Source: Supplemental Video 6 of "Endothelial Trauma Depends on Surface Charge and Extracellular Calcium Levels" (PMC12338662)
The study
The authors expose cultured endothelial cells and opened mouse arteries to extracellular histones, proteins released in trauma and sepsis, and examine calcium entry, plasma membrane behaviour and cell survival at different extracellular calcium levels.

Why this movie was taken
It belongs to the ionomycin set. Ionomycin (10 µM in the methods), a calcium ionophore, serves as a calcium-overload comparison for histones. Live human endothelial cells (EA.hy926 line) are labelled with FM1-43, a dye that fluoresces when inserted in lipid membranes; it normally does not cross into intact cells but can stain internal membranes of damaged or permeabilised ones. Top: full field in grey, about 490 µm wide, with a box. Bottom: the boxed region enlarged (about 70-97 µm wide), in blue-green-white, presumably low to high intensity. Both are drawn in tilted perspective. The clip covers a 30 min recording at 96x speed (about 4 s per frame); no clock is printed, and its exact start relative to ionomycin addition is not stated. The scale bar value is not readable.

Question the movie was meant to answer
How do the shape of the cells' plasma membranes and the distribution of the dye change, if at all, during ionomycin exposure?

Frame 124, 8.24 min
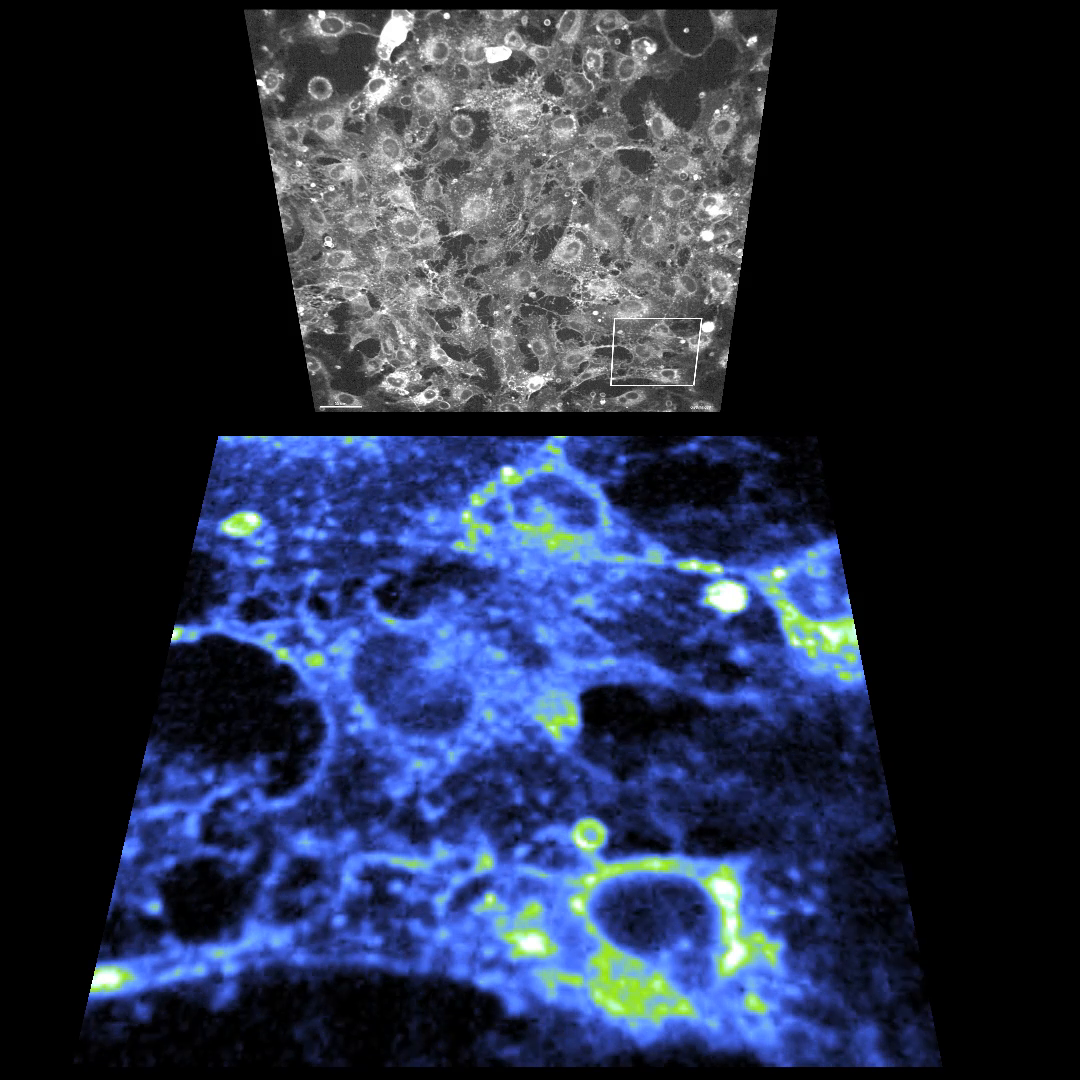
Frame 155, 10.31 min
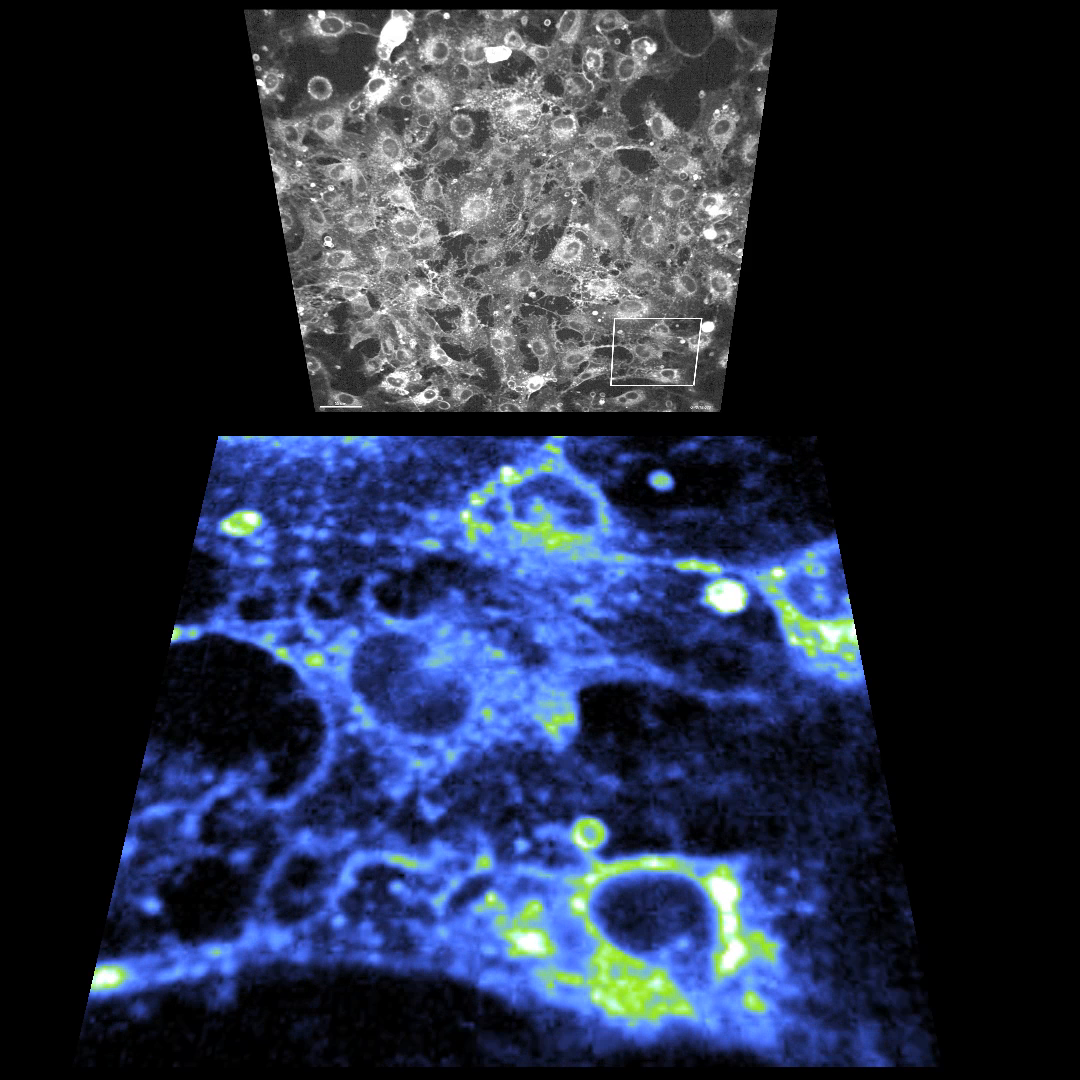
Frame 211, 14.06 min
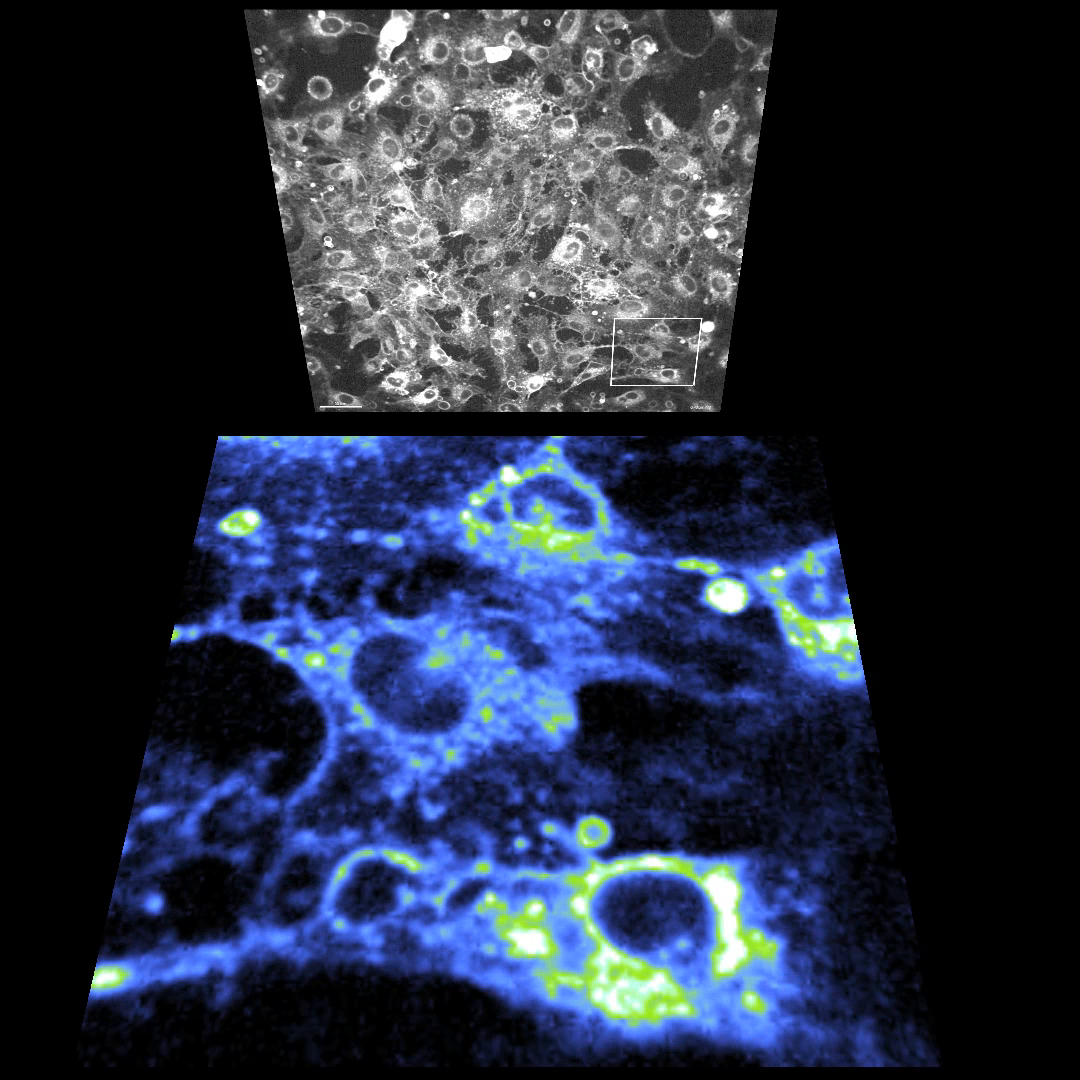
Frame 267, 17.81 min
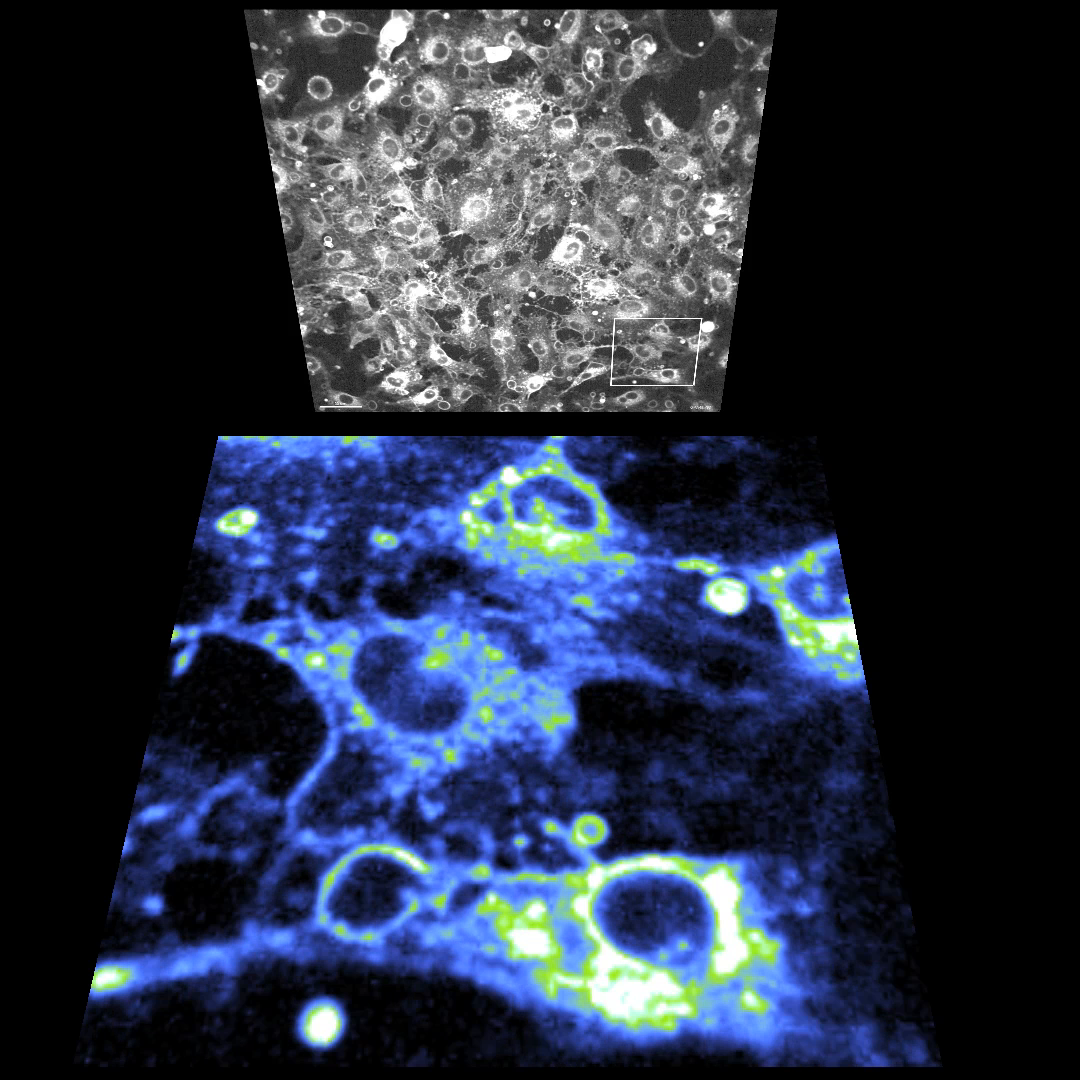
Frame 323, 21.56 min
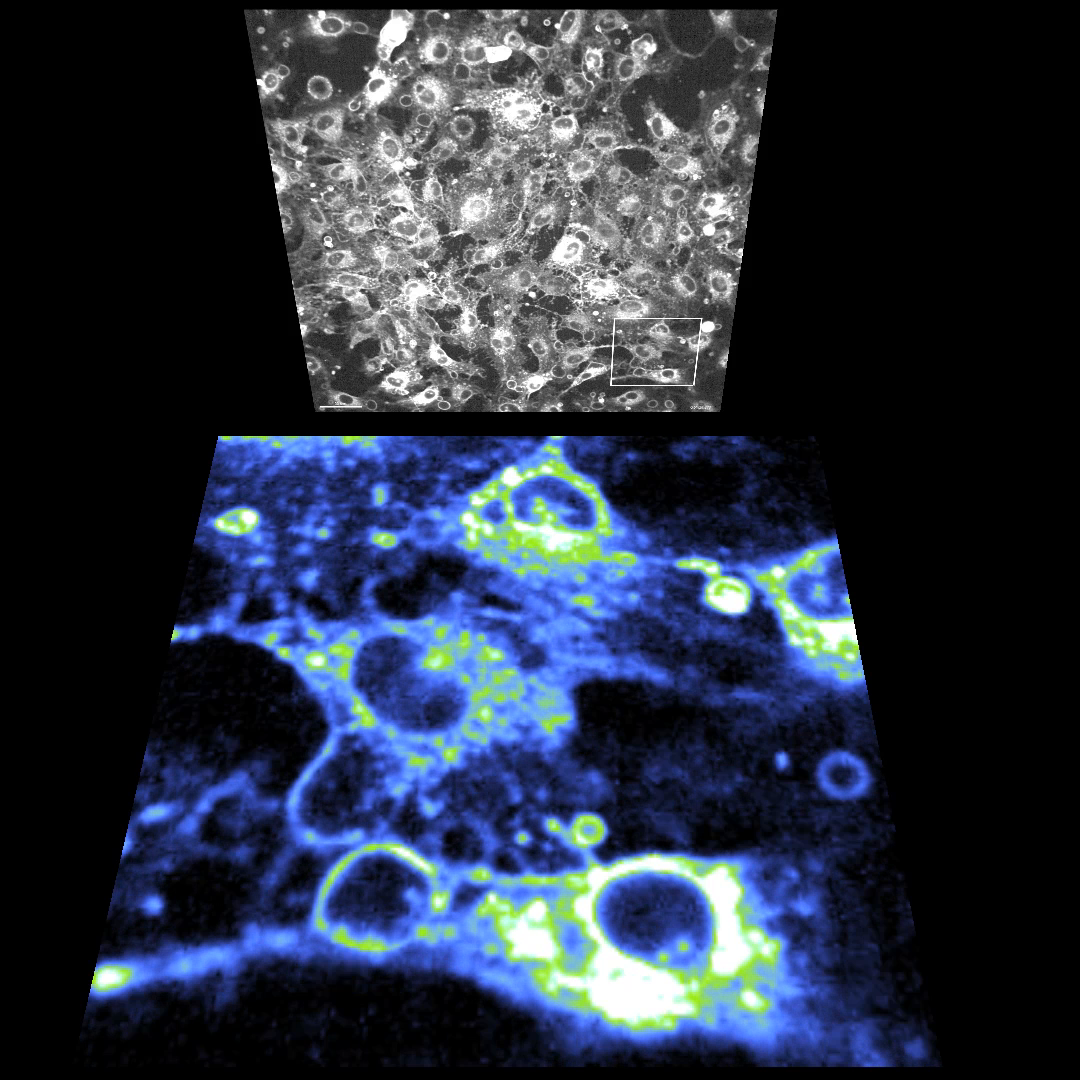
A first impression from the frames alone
A cell edge reverses curvature, from an arc around the gap to a bulge into it. Seen: the margin is concave around the gap at 8-14 min, nearly straight at about 17-18 min, rounded at its lower end by 19-20 min and a smooth convex bulge by 23-25 min. Known: a concave arc between adhesions is the normal shape of a contractile free edge, set by tension. Inference: passing through straight to convex would mark the moment outward pressure exceeds edge tension, giving a rare in-cell readout of that balance. It happens gradually over about 8 min, not as a sudden detachment, so this bleb may arise by loss of line tension along an existing edge instead of local membrane tearing from cortex.

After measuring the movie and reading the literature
A hollow cell edge slowly becomes a bleb
In one endothelial cell flooded with calcium, a stretch of inward-curving edge about 10 µm long straightened and bulged outward over about 15 minutes between two points that hardly moved; the authors already mark the resulting bleb, and what drove the change was not tested.

The cause of this shape change cannot be tested here: neither cortex, pressure nor time-resolved depth was imaged. What can be established is the change itself, in one edge of one cell.

Calcium overload makes cells shed membrane and bleb. In this movie one bleb can be followed from its start, because it grows from a sharply outlined margin beside a cell-free gap. After removing the perspective tilt, the lower half of that margin is an arc into the cell with a radius of about 10 µm at 8-10 min. From about 12-14 min it opens out, is straight at about 19-22 min and is convex at 30 min, its curvature going from +0.10 to -0.09 per µm. A separate contour method crosses zero at 21.5-21.8 min for three thresholds, without field drift. The middle advances about 0.15 µm/min between ends that hardly move. The first reader was right about the reversal, but it is later, slower and limited to the lower half.

A single continuous band in the kymograph argues against two membranes swapping in focus. Against a simple edge story, part of the darkening behind the edge comes before the shape change, and a faint line stays at the lower junction. A dorsal bleb swelling over the margin is therefore less likely but open.

A published model takes a straight edge as pressure-balanced. Reading the crossing as the moment of force balance is reasonable inference. Loss of line tension alone cannot be the cause, since it would tighten an inward arc; the net inward pull must change sign. Gradual peeling from the cortex is not excluded.

No repeat is confirmed. An edge scan that does recover this edge also gives other hits that vary with its settings, so it cannot show the event to be unique. The one stable hit in Video 5 is a beading fibre. The main gap arc there stays concave, although weaker in the last frame. A histone bleb grew much faster if scales match.

The paper arrows this bleb in Figure 4 A2; its ionomycin Z-stack in Figure 3 does not resolve edges. Blebbing from concave regions is known in Dictyostelium. What is left is one measured time course of a known kind of event.

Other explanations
A. Rivals to 'bleb growing from the existing edge' (together about 25%):
1. Optical section through a dorsal bleb swelling over the old margin (about 17%). For: another bleb in the inset appears over a textured lamella; darkening starts before the shape change; a line persists at the lower junction. Against: one unbroken band and no residual arc at mid-height.
2. Actin-driven lamellipodium (about 3%). For: the edge advances. Against: smooth, round, thin-rimmed, dark inside, no ruffles.
3. Neighbour or attachment pulling the edge (about 3%). Against: the lower end moves about 0.3 µm, the middle about 2.4 µm.
4. Drift, perspective or gain (about 2%). Against: drift 0.04 µm, same reversal for three thresholds.
B. Mechanisms within the best explanation, not distinguishable here: slow peeling of membrane from cortex; loss of cortical tension or adhesion; swelling. Slow growth is weak evidence only: a histone bleb apex in Video 9 moved about 5.6 µm in about 1.5 min if its scale and frame interval are the same, which was not verified.

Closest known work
PMC5532237 (passages read), nearest: Dictyostelium cells bleb preferentially at concave regions, where membrane tension pulls membrane off the cortex. Same: a concave stretch turns into a bleb. Differs: fast pressure-driven blebs in a migrating amoeba.
PMC10482382 (passages read): curvature x line tension, straight edge as the balanced reference. Same: force-balance reading. Differs: migrating epithelial edges, no blebs.
PMC12338662 (source, passages and figures read): marks this bleb.
PMC3918691 and PMC8293990 (search openings only, not opened): ionomycin disrupts actin and releases microparticles in lymphoma cells; swelling and blebbing with cytoskeleton depolymerisation in astrocytes.
Left as new: a measured time course of one endothelial edge going from concave to convex in ionomycin. No mechanism is new.

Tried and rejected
First automatic edge scan did not include the known edge among its matched stretches, so its result of no reversals in 21 arcs is void as a negative. Second scan finds it at 4 of 4 settings, but leaves roughly a quarter to two fifths of windows unmatched and gives other hits that change with the settings: 2-4 reversed places of 27-37 arc places in the main movie and 3-8 of 24-28 in Video 5 at the three smoother settings (10 of 41 and 11 of 38 at the noisiest). One weak lower-gap hit in the main movie (x about 400) recurs at 2 of 4 settings; a fit over that whole border stays concave at 0.023-0.030/µm in 6 of 7 frames, the seventh being spoiled by a floating particle. The scan therefore shows that this reversal is detectable, not that it is unique. Beading fibre in Video 5 rejected as a repeat after viewing. Column-wise curvature of the Video 9 bleb was erratic and not used. First media-12 script failed and was rerun. PMC12699424 gave no usable passage. No force or tension value was computed.

